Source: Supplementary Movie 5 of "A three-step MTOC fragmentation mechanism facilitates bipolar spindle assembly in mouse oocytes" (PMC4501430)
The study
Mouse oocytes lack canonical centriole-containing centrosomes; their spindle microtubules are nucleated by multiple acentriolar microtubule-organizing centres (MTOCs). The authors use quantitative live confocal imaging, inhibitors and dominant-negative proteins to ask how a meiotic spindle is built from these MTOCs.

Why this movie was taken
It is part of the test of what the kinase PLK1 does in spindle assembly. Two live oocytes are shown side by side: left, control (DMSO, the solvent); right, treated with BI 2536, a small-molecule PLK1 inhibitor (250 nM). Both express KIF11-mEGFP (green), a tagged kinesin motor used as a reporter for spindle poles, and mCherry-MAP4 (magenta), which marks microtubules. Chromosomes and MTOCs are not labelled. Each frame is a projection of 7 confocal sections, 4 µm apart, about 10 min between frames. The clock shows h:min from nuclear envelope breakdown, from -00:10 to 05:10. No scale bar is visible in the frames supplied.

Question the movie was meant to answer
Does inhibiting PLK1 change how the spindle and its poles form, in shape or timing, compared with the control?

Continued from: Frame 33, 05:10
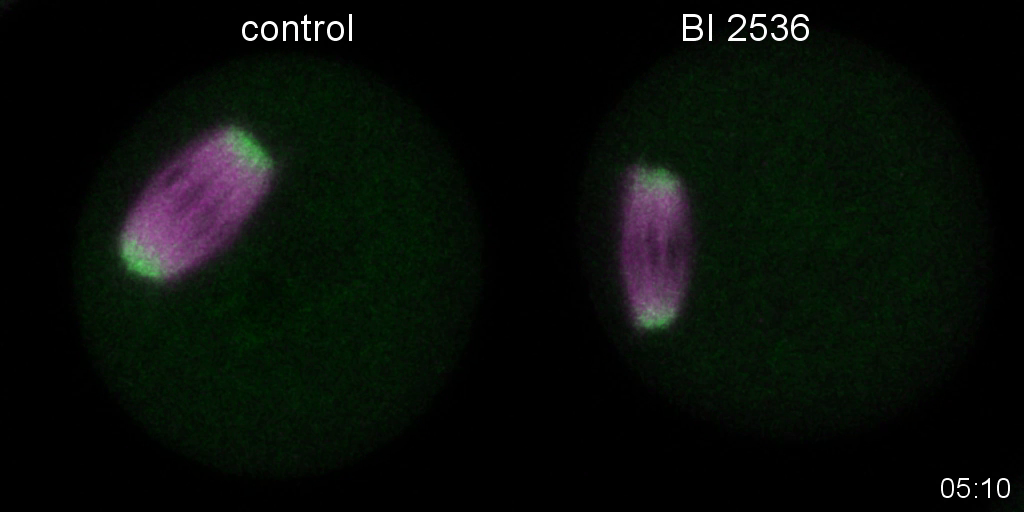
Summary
A mouse oocyte builds its meiotic spindle without centrioles: many MTOCs nucleate microtubules, which motors such as KIF11 are thought to slide and sort into two poles. In the control, MAP4-marked foci surround the intact nucleus at -00:10, and after breakdown (00:00) microtubules fill the nuclear territory, with KIF11 bound along them. The mass stays multi-cornered at 00:50, changes axis around 01:30-01:50, then lengthens by about a quarter at constant width into a bipolar barrel with KIF11 at both ends (02:00-02:10). KIF11 then strengthens at both poles while the spindle changes little in length.

With PLK1 inhibited, microtubules start from one large mass and a separate aster. Net growth levels off by 00:50, when they fan from a single KIF11 cap. The array swings and travels for hours. Its far end closes by 02:50 and mostly stays closed; the frayed look at 04:00 is probably a tilt out of view. Faint KIF11 gathers there from 03:30-03:50, is clear by 04:20, and both poles are nearly equal by 05:00-05:10. Neither oocyte reaches anaphase. Undispersed MTOC material probably explains the one-sided start.

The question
Yes for this pair, but the movie answers only partly overall. PLK1 inhibition changed shape: a one-sided fan replaced the control's multi-cornered mass (00:50), one pole dominated long after the control was bipolar (02:10, 03:50), and the final spindle was about three-quarters as wide. It also changed timing: KIF11 gathered at the first pole earlier, but clearly at a second over two hours later (04:20 versus 02:10). Bipolarity was delayed, not abolished, matching other inhibited oocytes, which elongate late into smaller spindles and arrest before anaphase (PMC4319955). Microtubules still assembled, but MAP4 signal rose less: about 1.6-fold against threefold from 00:00 to 00:30. One oocyte per condition shows no variability, and tilt affects apparent shape. Unlabelled MTOCs leave the cause open. The dose exceeds one already maximally effective in that study, so residual activity is unlikely, but off-target inhibition cannot be excluded.

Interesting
1. The inhibited oocyte forms a KIF11 cap by 00:50, before the control has any. Clustered MTOCs may make a ready-made pole, so that dispersal normally delays focusing. In the study's companion movies, an untreated oocyte whose Cep192-marked MTOC fragments late also makes a one-sided fan, so the fan may report an undivided MTOC rather than PLK1 loss itself. The order is clear here; the cause is a guess. MTOC imaging and artificial MTOC clustering with PLK1 active could test it.

2. A second pole emerges late opposite the first, and KIF11 evens out by 05:10. Motors and crosslinkers may build it with little MTOC material: in a companion movie of another inhibited oocyte, visible Cep192 stays in one or a few foci at one end while the other end closes. MTOC fragments too faint to see could still move there. The appearance is fairly certain, the route is not. Pericentrin labelling, photoactivated KIF11 and late KIF11 or dynein inhibition would help.

3. The one-sided array often travels pole-first, then swivels near the cortex. Unbalanced microtubule forces might move it, but oocyte rolling is possible, so confidence is low. Tracking cortical landmarks, with actin or dynein inhibition, could separate these.

